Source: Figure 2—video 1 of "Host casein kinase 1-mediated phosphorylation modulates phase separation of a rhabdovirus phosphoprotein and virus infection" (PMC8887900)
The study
The authors work on barley yellow striate mosaic virus (BYSMV), a negative-sense RNA virus of cereals. They study the bodies formed by its phosphoprotein (P) in plant cells and in the test tube, and ask what controls them and how they relate to virus replication and transcription.

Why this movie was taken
It belongs to the test-tube experiments, which use purified protein with no cells present. His-tagged GFP-P (wild-type P fused to GFP) was made in E. coli and diluted in buffer; the matching figure panel gives 10 µM protein in 125 mM NaCl at room temperature. Green is GFP, so it shows where the P protein is. This is a FRAP (fluorescence recovery after photobleaching) experiment: part of a droplet is bleached once with a 488 nm laser at 50% power and then followed by confocal microscopy. The methods give 20 s between images for in vitro videos; the printed clock runs from 0 to about 6 min 20 s. Single panel; scale bar 1 µm.

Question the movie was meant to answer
After bleaching, what happens to the GFP-P signal in the bleached area over time, and what does this say about how mobile the protein is within the droplet?

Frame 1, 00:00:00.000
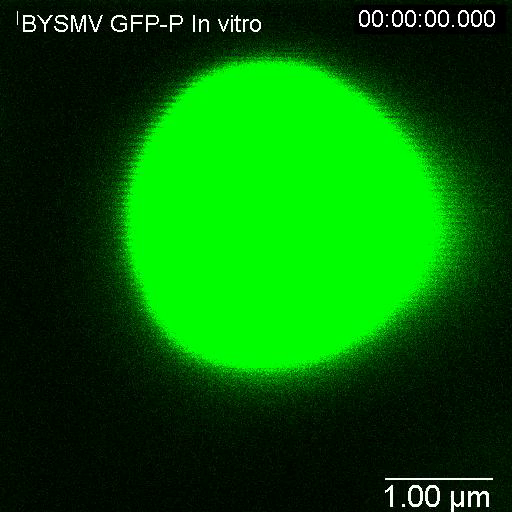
GFP-P has separated from dilute solution into a dense droplet about 3 µm across, and at clock zero it appears intact and unbleached. In rhabdoviruses generally, P is the polymerase cofactor: it links the L polymerase to the nucleoprotein-coated RNA and keeps new nucleoprotein soluble. P proteins typically combine self-associating domains with flexible, disordered stretches, and such multivalent proteins can condense through many weak, short-lived contacts. Here there is only purified protein in buffer, with no RNA, other viral protein or host factor, so P (with its GFP tag) is enough to form this body.

The strong GFP signal inside against near-darkness outside shows that P is heavily concentrated in the droplet; the faint surrounding haze is probably mostly out-of-focus light. The smooth, rounded outline suits a liquid shaped by surface tension, although it is slightly lopsided, perhaps from contact with the glass or a past fusion. A soft gel could look the same, so shape alone cannot settle it.

Bleaching will test this by destroying GFP fluorescence locally without removing P. If molecules exchange, unbleached GFP-P should move in and the signal return; if they are locked together, the dark area should persist. The interior is saturated here, so its uniformity cannot be judged.

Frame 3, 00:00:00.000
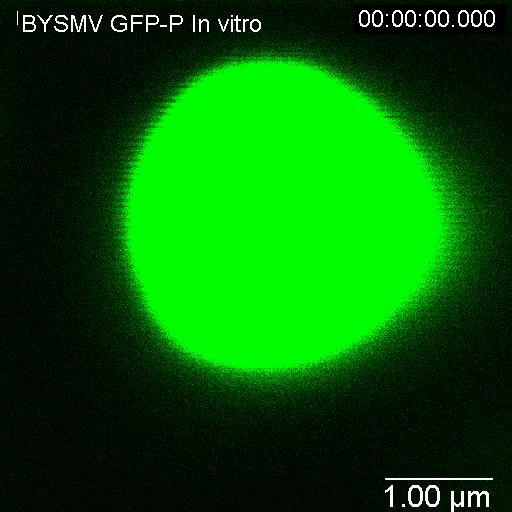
The GFP-P droplet has not changed: it is still unbleached, with the same outline, and the clock still reads zero. This is most likely the same pre-bleach image held on screen, so no experimental time has passed. The match therefore cannot be taken as evidence that the droplet is stable or that P is immobile. Even in a droplet at rest, P molecules could be swapping places constantly without altering the picture, because every molecule carries the same tag and one replaces another unseen. Only the bleach, by making some of them dark, can reveal that movement.

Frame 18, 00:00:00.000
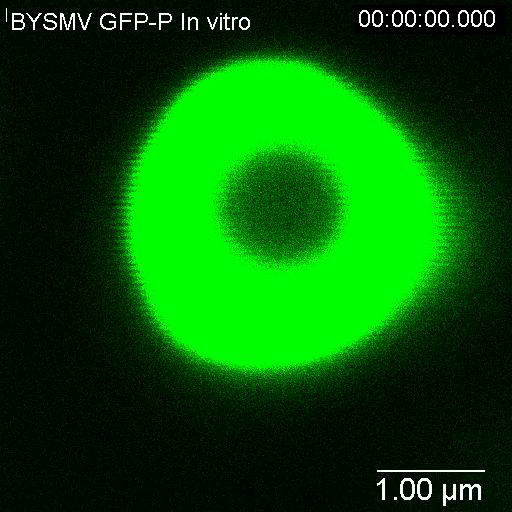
The bleach has now destroyed GFP fluorescence in a round patch about 1.2 µm wide inside the droplet, splitting one protein population into dark and still-glowing P. The droplet keeps its outline, so the patch is most likely not a cavity: P should still be there at much the same density, with its tag silenced. The clock still reads zero, so this is the starting point for recovery.

The patch is well defined, with only a narrow graded rim, so P did not mix across the droplet during the bleach and this scan. Free GFP in water would cross this distance within milliseconds, so P is probably slowed by crowding and self-association. That does not yet distinguish a viscous liquid from a gel. The weak signal left inside could be unbleached protein, out-of-focus light or early return.

Unbleached P surrounds the patch, so recovery would come mainly from P moving within the droplet. Saturation hides any dimming of that reservoir.

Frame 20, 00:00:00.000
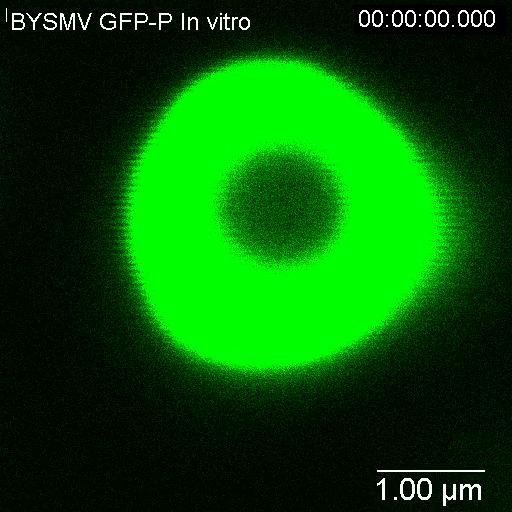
The GFP-P droplet shows no change: the bleached patch is as dark, as wide and as sharply bounded as before, and the clock still reads zero. This is most likely the same first post-bleach image held on screen, so no time has passed in which P could move. The persisting dark patch is therefore not evidence that P is locked in place, and the recovery has yet to be sampled.

When the clock does advance, where the signal returns will be as informative as how much. If unbleached P diffuses in from the surrounding dense phase, the patch should fill from its rim and its edge should blur. If the silenced GFP instead regained fluorescence on its own, as some fluorophores partly do after bleaching, the patch should brighten evenly while keeping its sharp edge.

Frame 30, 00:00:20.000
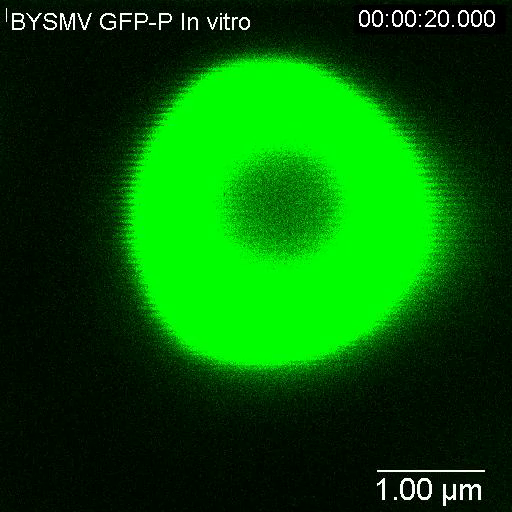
GFP-P has begun to return to the bleached patch, the first sign that P molecules move within the droplet. In 20 s the patch center becomes about one and a half times as bright, and the dark area narrows from about 1.24 to 1.12 µm. Signal is gained fastest near the rim, about 1.4 times the gain at the center, and on all sides. This is what exchange should produce: unbleached P diffuses inward from the surrounding dense phase while dark P spreads outward, probably as contacts between P molecules break and re-form.

Silenced GFP recovering on its own would not favor the rim, so movement most likely accounts for a good part of the gain. The center has brightened too, which could include P arriving from above or below the bleached zone, or some GFP switching back on. Because the patch is still clearly dark, exchange over roughly half a micrometer takes longer than 20 s, far slower than for free protein in water.

The droplet's outline has pulled in by about 0.05 µm, mainly along one soft-edged flank, which could reflect mild dimming rather than lost protein.

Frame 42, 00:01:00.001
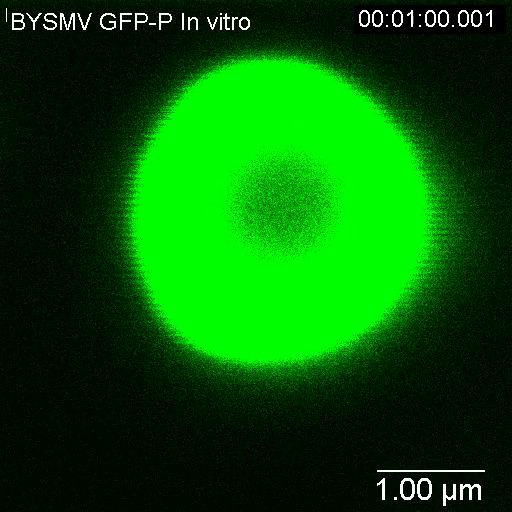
GFP-P keeps exchanging within the droplet. By one minute the center of the bleached patch is about twice as bright as just after the bleach, the dark core is shallower, and its border with the unbleached protein is more gradual. The gain is already slowing, since the step to 60 s is smaller than the step to 40 s. Both are now spread almost evenly across the patch, as expected once incoming P has reached the center. Unbleached P is probably working inward as its contacts with neighbors break and re-form, while bleached P disperses outward. The patch is still clearly dimmer than its surroundings, so mixing across about half a micrometer is incomplete. This suits a very viscous liquid, but a slow or immobile fraction of P cannot yet be ruled out.

The droplet's bright edge draws in by a little under 0.1 µm on its soft, bulging flank and hardly at all on the opposite side, while the patch stays in place, which argues against simple drift. Spreading bleached P or imaging-induced bleaching could dim that sloping flank below visibility; real loss of protein is possible but not shown.

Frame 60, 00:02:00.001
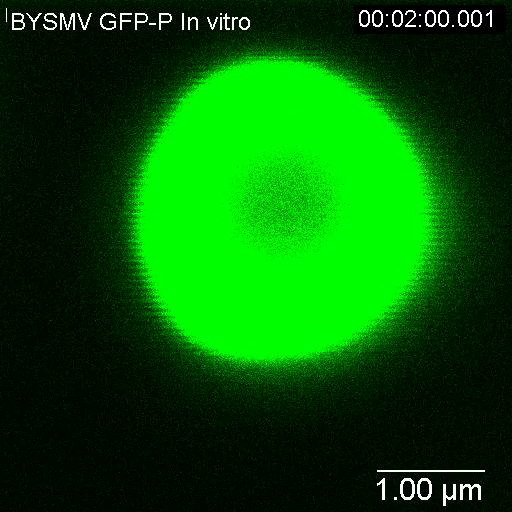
GFP-P is still exchanging at two minutes, but each 20 s step now adds less: the center of the bleached patch gains about as much in the whole second minute as it did in 20 to 40 s, and the dark core shrinks slightly, with no abrupt refilling. That decelerating creep suits P molecules that repeatedly let go of one set of neighbors and bind another, rather than a patch closed by bulk flow. If diffusion is responsible, moving across about 0.6 µm in roughly a minute implies a coefficient of about 0.002 µm²/s for the P that moves, tens of thousands of times below that of free GFP in water.

The patch remains dimmer than its surroundings, so a slow or trapped fraction of P is still possible. Incomplete return would not prove one, however: the bleach silenced roughly a sixth of the imaged section, and probably somewhat more of the volume, so even perfect mixing would leave the whole droplet a little dimmer.

The droplet's bright edge draws in slightly, probably from drift plus dimming; its rounded shape otherwise holds.

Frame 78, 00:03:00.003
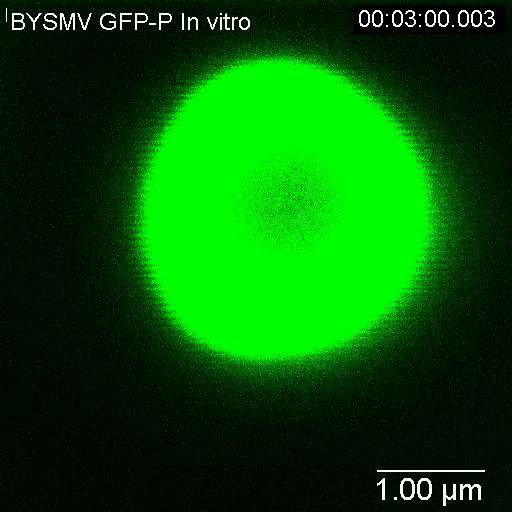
Between two and three minutes, GFP-P continues to exchange slowly. The bleached patch gains a little more signal and its core becomes shallower, although its visible width barely changes. The patch also keeps its place within the droplet, so the dense phase is not visibly swirling or rolling, and individual P molecules are probably trading places by slow diffusion.

The duration of the rise is informative. Spontaneous GFP recovery is usually largely over within seconds to tens of seconds, so a gain still under way in the third minute points more strongly to moving protein. P in the center remains clearly dimmer, so a slow or trapped fraction is still possible.

Saturation will soon matter more: once the patch reaches the detector's ceiling it will look fully recovered, even if unbleached P has not fully mixed in. The droplet stays rounded; its bright edge draws in slightly on one side, as before, without showing that P is dissolving away.

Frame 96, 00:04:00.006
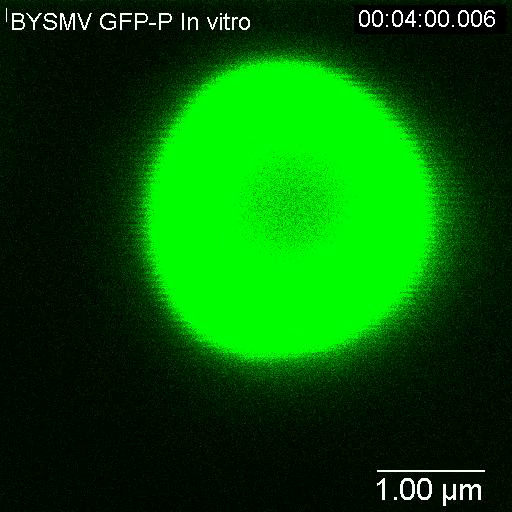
GFP-P is still mixing into the bleached patch early in the fourth minute, but only slightly: the core brightens by an amount barely above the scatter between images, with no clear rise in the last 20 s, and its faint border hardly moves. A weakening gain is what diffusion predicts, because as bleached and unbleached P intermix, the difference driving net exchange shrinks even if each molecule moves as fast as before. A trapped fraction of P, or a droplet slowly stiffening as its contacts mature, could also flatten the recovery, and this interval cannot separate them.

The patch and both sides of the droplet shift slightly in the same direction, so the whole droplet has probably drifted by about 0.04 µm. Drift therefore explains much of the one-sided edge change here, and the dense phase moves as a unit without visible internal flow. The rounded body persists after much of the patch signal has returned, which favors a very viscous, dynamic condensate over a fully locked solid.

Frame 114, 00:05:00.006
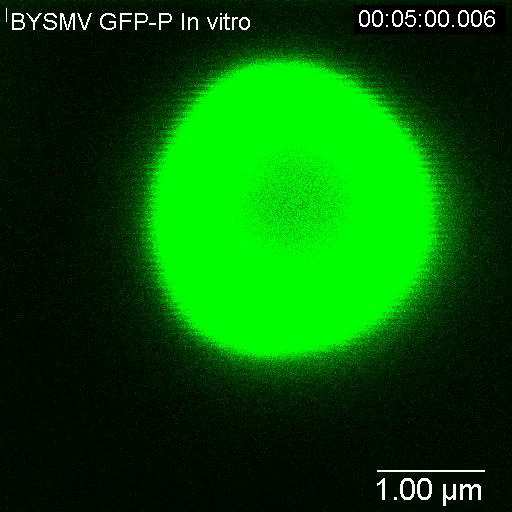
GFP-P shows no clear net exchange in the fifth minute: the bleached patch keeps its brightness and width within the image noise, and its center is still dimmer than the protein around it. Some P may still be swapping neighbors, but any inflow is now too small to see.

A dip that stays compact while its depth holds steady is informative. P moving at about 0.002 µm²/s, the rate suggested by the early return, would spread well over a micrometer in five minutes and should have kept making the dip broader and shallower. Slow diffusion of one uniform population therefore fits poorly. More likely a mobile share of P has largely exchanged, while another share is held in longer-lived contacts. Bleaching by the imaging scans could also hold the signal flat by canceling a small inflow, though it would not by itself keep the dip so compact. Saturation hides the dip's outer slopes, so the size of a held share cannot be read.

Patch and droplet again shift slightly together, by about 0.02 µm, so the one-sided edge change is probably partly drift.

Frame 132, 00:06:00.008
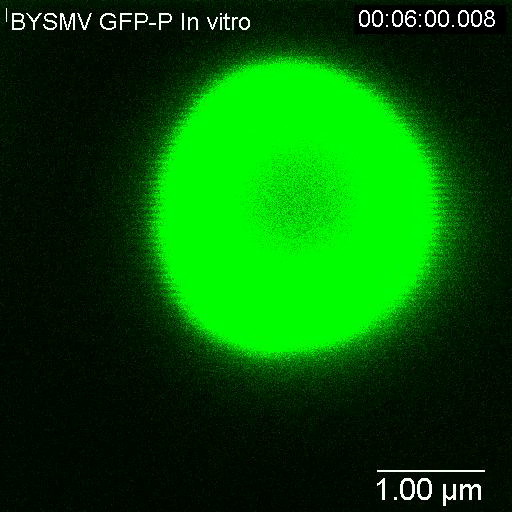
GFP-P shows no clear further exchange in the sixth minute: the bleached patch keeps about the same brightness and width, and any difference is within the image noise. Its center remains dimmer than the surrounding protein, so bleached and unbleached P have not visibly evened out. About three quarters of the visible return at the center came in the first 80 s, which fits a share of P that swaps neighbors alongside another share held in longer-lived contacts.

A flat signal does not prove that P has stopped moving. Very slow diffusion could hide in the noise, and bleaching by each imaging scan could cancel a small inflow of unbleached P. The surrounding saturation also prevents measuring what fraction has recovered.

Patch and droplet drift together again by about 0.04 µm, and the rounded outline holds. The dense phase therefore moves as one body, with no visible internal flow.

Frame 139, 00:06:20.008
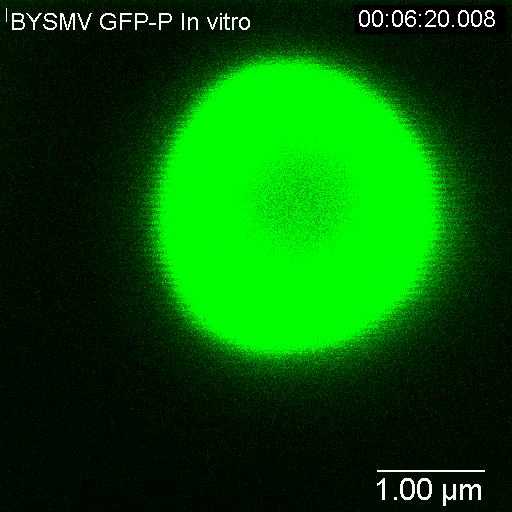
GFP-P makes no further visible return in the last 20 s: the bleached patch keeps its brightness and width within the noise, and its center is still dimmer than the protein around it. The movie therefore ends with partial recovery. Some P clearly exchanged within the droplet, mostly in the first few minutes, but mixing across about half a micrometer was unfinished after more than six. P alone thus forms a dense phase that is very viscous or partly gel-like, in which mobile molecules probably coexist with others held in longer-lived contacts. Saturation around the patch and possible bleaching by the imaging scans leave the size of any immobile share unknown.

The rounded outline holds, with a slight inward shift of one edge that could be dimming or drift. If P behaves similarly in plant cells, its bodies could keep their form while P turns over, but RNA, other viral proteins and host factors, absent here, could change that mobility.

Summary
Purified GFP-P, with no RNA, other viral proteins or host factors, concentrates into a dense droplet about 3 µm across, probably held together by many weak contacts between P molecules. At clock 0 the bleach silences GFP in a patch about 1.2 µm wide without evidently removing the protein, so unbleached P entering the patch becomes visible. In the first 20 s the patch brightens most near its rim and less at its center, as inward diffusion predicts. The center makes about half of its visible gain by 40 s and three quarters by 80 s, then slows, and shows no clear gain from about 4 min to 6 min 20 s, when it is still dimmer than its surroundings. Unbleached P most likely diffuses in as contacts break and re-form, while bleached P leaves. The patch and droplet drift together with no visible internal flow, and the body stays rounded. P alone therefore makes a condensate that exchanges molecules slowly: very viscous, and perhaps partly gel-like.

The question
GFP-P signal returns to the bleached area gradually and incompletely, so at least some P is mobile within the droplet, but slowly. The movie answers this partly. The first post-bleach frame and those at 20 s, 1 min and 2 min show the main gain; 4 min shows that it has nearly stopped, and 6 min 20 s shows the remaining dim center. The early rim-first gain and the rise lasting minutes both favor moving protein over spontaneous GFP recovery. The patch center is not saturated, so an apparent half-time of about 40 s can be read for the part that returns, suggesting diffusion of very roughly 0.002 µm²/s. The mobile fraction cannot be read, because the surrounding protein is saturated before and after the bleach and imaging may bleach it further. The bleach itself removed only about a sixth of the fluorescent area in the section. For comparison, fresh droplets of rabies virus P alone, in a crowding agent, recovered almost fully in about 10 min with a half-time near 100 s, and hardly at all after 3 h [PMC9767369]. This is one droplet of unstated age, so typical behavior is unknown.

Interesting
1. The dim patch stays compact, about 0.8 to 1 µm wide from 2 min onward, and its depth holds steady from about 4 min. Diffusion of one uniform population fits this poorly, so P may include a mobile population and one held in longer-lived contacts. Confidence is moderate for a held share and low for its size, since saturation hides the patch's outer slopes and scan bleaching may contribute. Unsaturated FRAP with different patch sizes and droplet ages would test it.

2. The droplet's bright outline narrows by about 0.3 µm across its width, less along its height, more than drift explains. Spreading bleached P and scan bleaching are likely causes; P dissolving or a focus change is possible. Confidence is high for the narrowing, low for the cause. Compare unbleached neighbors, and track size by transmitted light.

3. The lopsided outline loses a soft bulge on one flank, mostly by about 80 s, but the brightest part of the droplet does not become rounder. Dimming of a sloping flank therefore explains this better than surface tension rounding the body. In the paper's companion fusion movie, one GFP-P droplet about 3 µm wide absorbs a smaller one and rounds up in about 20 s, so those droplets do flow as liquids. Fusing and bleaching droplets of the same age, with and without RNA or nucleoprotein, would show whether a held share of P appears as droplets age and whether viral partners change the material.

